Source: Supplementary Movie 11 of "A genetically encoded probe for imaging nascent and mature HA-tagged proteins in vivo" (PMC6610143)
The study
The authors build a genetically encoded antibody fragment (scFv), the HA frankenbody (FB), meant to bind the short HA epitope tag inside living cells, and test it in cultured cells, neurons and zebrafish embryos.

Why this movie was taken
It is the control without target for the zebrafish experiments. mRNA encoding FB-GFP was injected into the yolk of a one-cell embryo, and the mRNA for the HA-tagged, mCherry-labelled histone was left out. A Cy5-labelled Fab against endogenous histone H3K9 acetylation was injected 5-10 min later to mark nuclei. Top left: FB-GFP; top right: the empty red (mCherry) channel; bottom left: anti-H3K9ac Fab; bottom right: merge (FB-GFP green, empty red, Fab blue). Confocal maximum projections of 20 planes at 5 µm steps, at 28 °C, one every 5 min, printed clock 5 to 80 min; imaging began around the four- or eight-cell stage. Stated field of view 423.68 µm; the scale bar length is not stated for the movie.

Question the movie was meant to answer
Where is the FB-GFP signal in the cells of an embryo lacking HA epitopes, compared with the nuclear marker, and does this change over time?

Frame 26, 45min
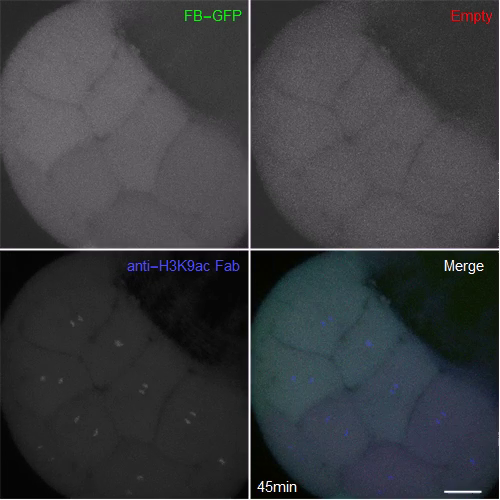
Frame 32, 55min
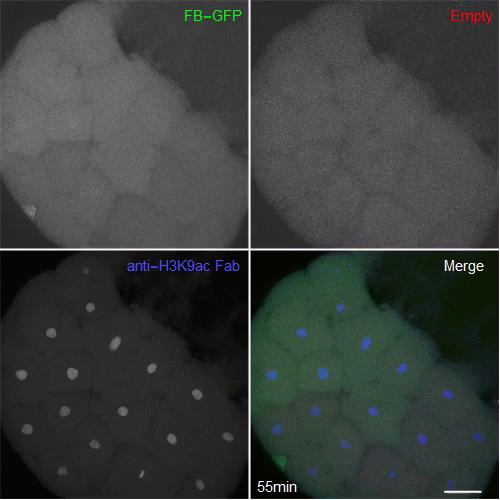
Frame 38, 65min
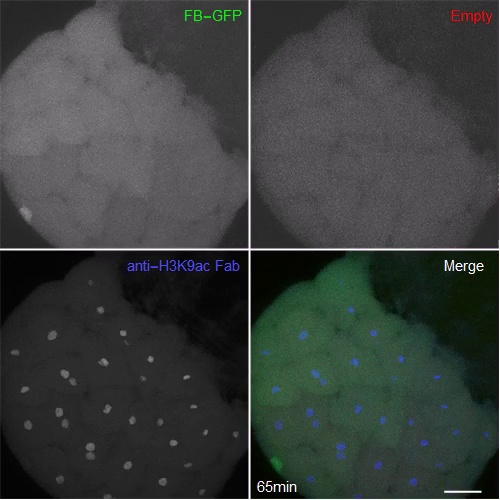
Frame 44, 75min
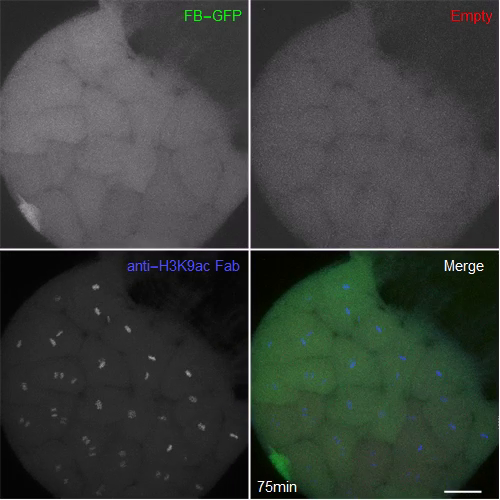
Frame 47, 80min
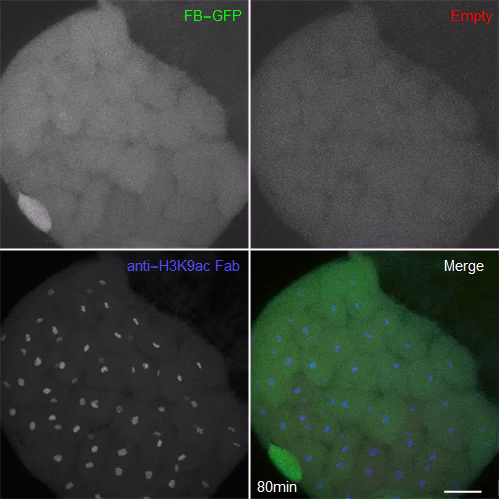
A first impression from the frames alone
A very bright FB-GFP body with no Fab-marked nucleus grows into view at the embryo surface. Seen: a speck at 50 min becomes a wedge and, by 80 min, a smooth, sharply bounded oval far brighter than any blastomere. The empty channel shows no matching body, which argues against broad-spectrum autofluorescence of a dying cell. No Fab-marked nucleus appears in it while its neighbours pass through interphase and mitosis. Inference: it may be an enucleate, membrane-bound fragment that trapped a large share of the injected mRNA and keeps translating it, or a cell whose nucleus lies outside the imaged depth. If it is a fragment, cytoplasm without a nucleus would be sustaining strong translation. Its apparent growth may only be movement into the imaged volume.

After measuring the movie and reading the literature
Bright green body is probably a cell
A strikingly bright green oval that grows at the edge of one control zebrafish embryo, with no nucleus visible in the movie, is most likely an unusually well-labelled ordinary embryo cell coming into the imaged volume: the paper's own later picture of this embryo shows two such bodies side by side, one of them with a nucleus projecting over it.

In one control zebrafish embryo, which makes the FB-GFP probe but has no HA target, a bright green body appears at the edge facing away from the visible yolk. The observation is right. The body is absent at 45 min, a speck at 50 min and a sharp oval of about 79 x 34 um at 80 min. Its area rises in steps from 190 to 2078 um2 between 55 and 80 min. At the same distance from the outline it is far greener than other cells (139-148 against 80-90), unsaturated, and has no red counterpart. It carries the usual haze of Fab, so it resembles cytoplasm of the same embryo rather than debris.

What cannot be tested here comes first. There is no z-stack, membrane label or mRNA label, and the step from one body to two was not filmed. Cause and mechanism are therefore inference, from one body in one embryo.

The enucleate-fragment reading rests on the missing nucleus. That is real: none at 0 of 6 measured time points, with a detector that finds 17-61 nuclei elsewhere. But it is weak evidence. Windows of the same size elsewhere along the rim hold no nucleus at 52% of positions at 80 min and at 82-100% earlier, because the rim is seen only in part.

Supplementary Figure 7b shows this embryo mirrored: 20 of 20 nuclei read from its 70 min panel coincide with the movie at 70 min, against 4 of 20 unmirrored. Its 100 min panel, about 20 min after the movie ends, shows two abutting bright ovals. In 1 of the 2 a nucleus projects about 6 um from the centre; only 3% of positions at that depth have one so close, although some nucleus falls within such an oval about 70% of the time by chance. The other oval shows none. So the nucleus supports a cell moderately, not decisively; the two-cell look points the same way. The first reader named both a nucleus and division as refuting results, and offered a cell outside the imaged depth as the alternative.

The simplest account, at 80%, is a blastomere with an unusually large share of the mRNA injected into the yolk next to the cell, entering the stack and probably dividing. Smaller FB-GFP steps between blastomeres exist in the same embryo, though no other cell is this bright. Real brightening cannot be told from entry into the stack.

The paper prints the body without comment and calls the control signal evenly distributed; its nuclear ratio is unaffected. The other zebrafish movie shows none (0 of 1). Patchy results after yolk mRNA injection are known for Cre. The figshare stacks would settle it. Low interest.

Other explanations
1. Enucleate fragment translating trapped mRNA: about 8%. For: no nucleus at 0 of 6 time points measured and none in 1 of 2 ovals. Against: absence is expected in 52-100% of such windows; two cell-like ovals, one with a near-central nucleus. Decisive test (z-stack, DNA and membrane labels) cannot be run here.
2. Yolk-connected marginal or syncytial cytoplasm with more mRNA: about 8%. For: mRNA was injected in the yolk near the cell. Against: sharp closed outline, edge away from the visible yolk. Continuity with yolk untested.
3. Dying or autofluorescent cell or debris: about 3%. Against: no red excess, normal Fab, inside the embryo outline.
4. Display, codec or repeat artefact: <1%. Against: separate time points, unsaturated, also in the figure.
Real synthesis versus entry into the stack: peak GFP rises 113 to 156 in 25 min, but partial volume changes too, so not separable.

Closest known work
Nearest: PMC6610143 (source, opened): prints the same body in the same embryo, undiscussed; what is left is only the remark that it is there and what it probably is.
PMC10433388 (opened): partial or mosaic conversion in some animals after iCre mRNA injection into the yolk at the one-cell stage. Same: patchy outcome after yolk mRNA injection. Differs: read by later recombination, not mRNA share at cleavage.
PMC6803375 (opened): similar Fab/mRNA yolk injection and mounting; passages returned report no such body.
PMC8734261 (opened): mosaic G0 gene editing; loosely related.
PMC2686166 (opened): zebrafish cytokinesis mutant; passages returned give no enucleate-fragment case.
Searches 21-23, 29-32, 35 found no direct match. Unequal inheritance of injected mRNA among blastomeres is general knowledge that I did not find tested in an opened paper.

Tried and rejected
Growth curve as evidence of synthesis: confounded with entry into the stack. Ring comparison in which body Fab and red looked dimmer: a rim effect, mostly gone at matched depth. Ratio-based nucleus detector: false hits in the body (1, 1, 2) and biased rim percentages (90, 78, 42% nucleus-free); replaced by the depth-corrected one. Presence of any nucleus in the oval as evidence: rejected, about 70% by chance. Second bright cell at the bottom edge: a small brighter spot at 35-45 min, too weak. Automated overlay of figure panels: PDF not in the sandbox, so panels were aligned on their corners by hand.

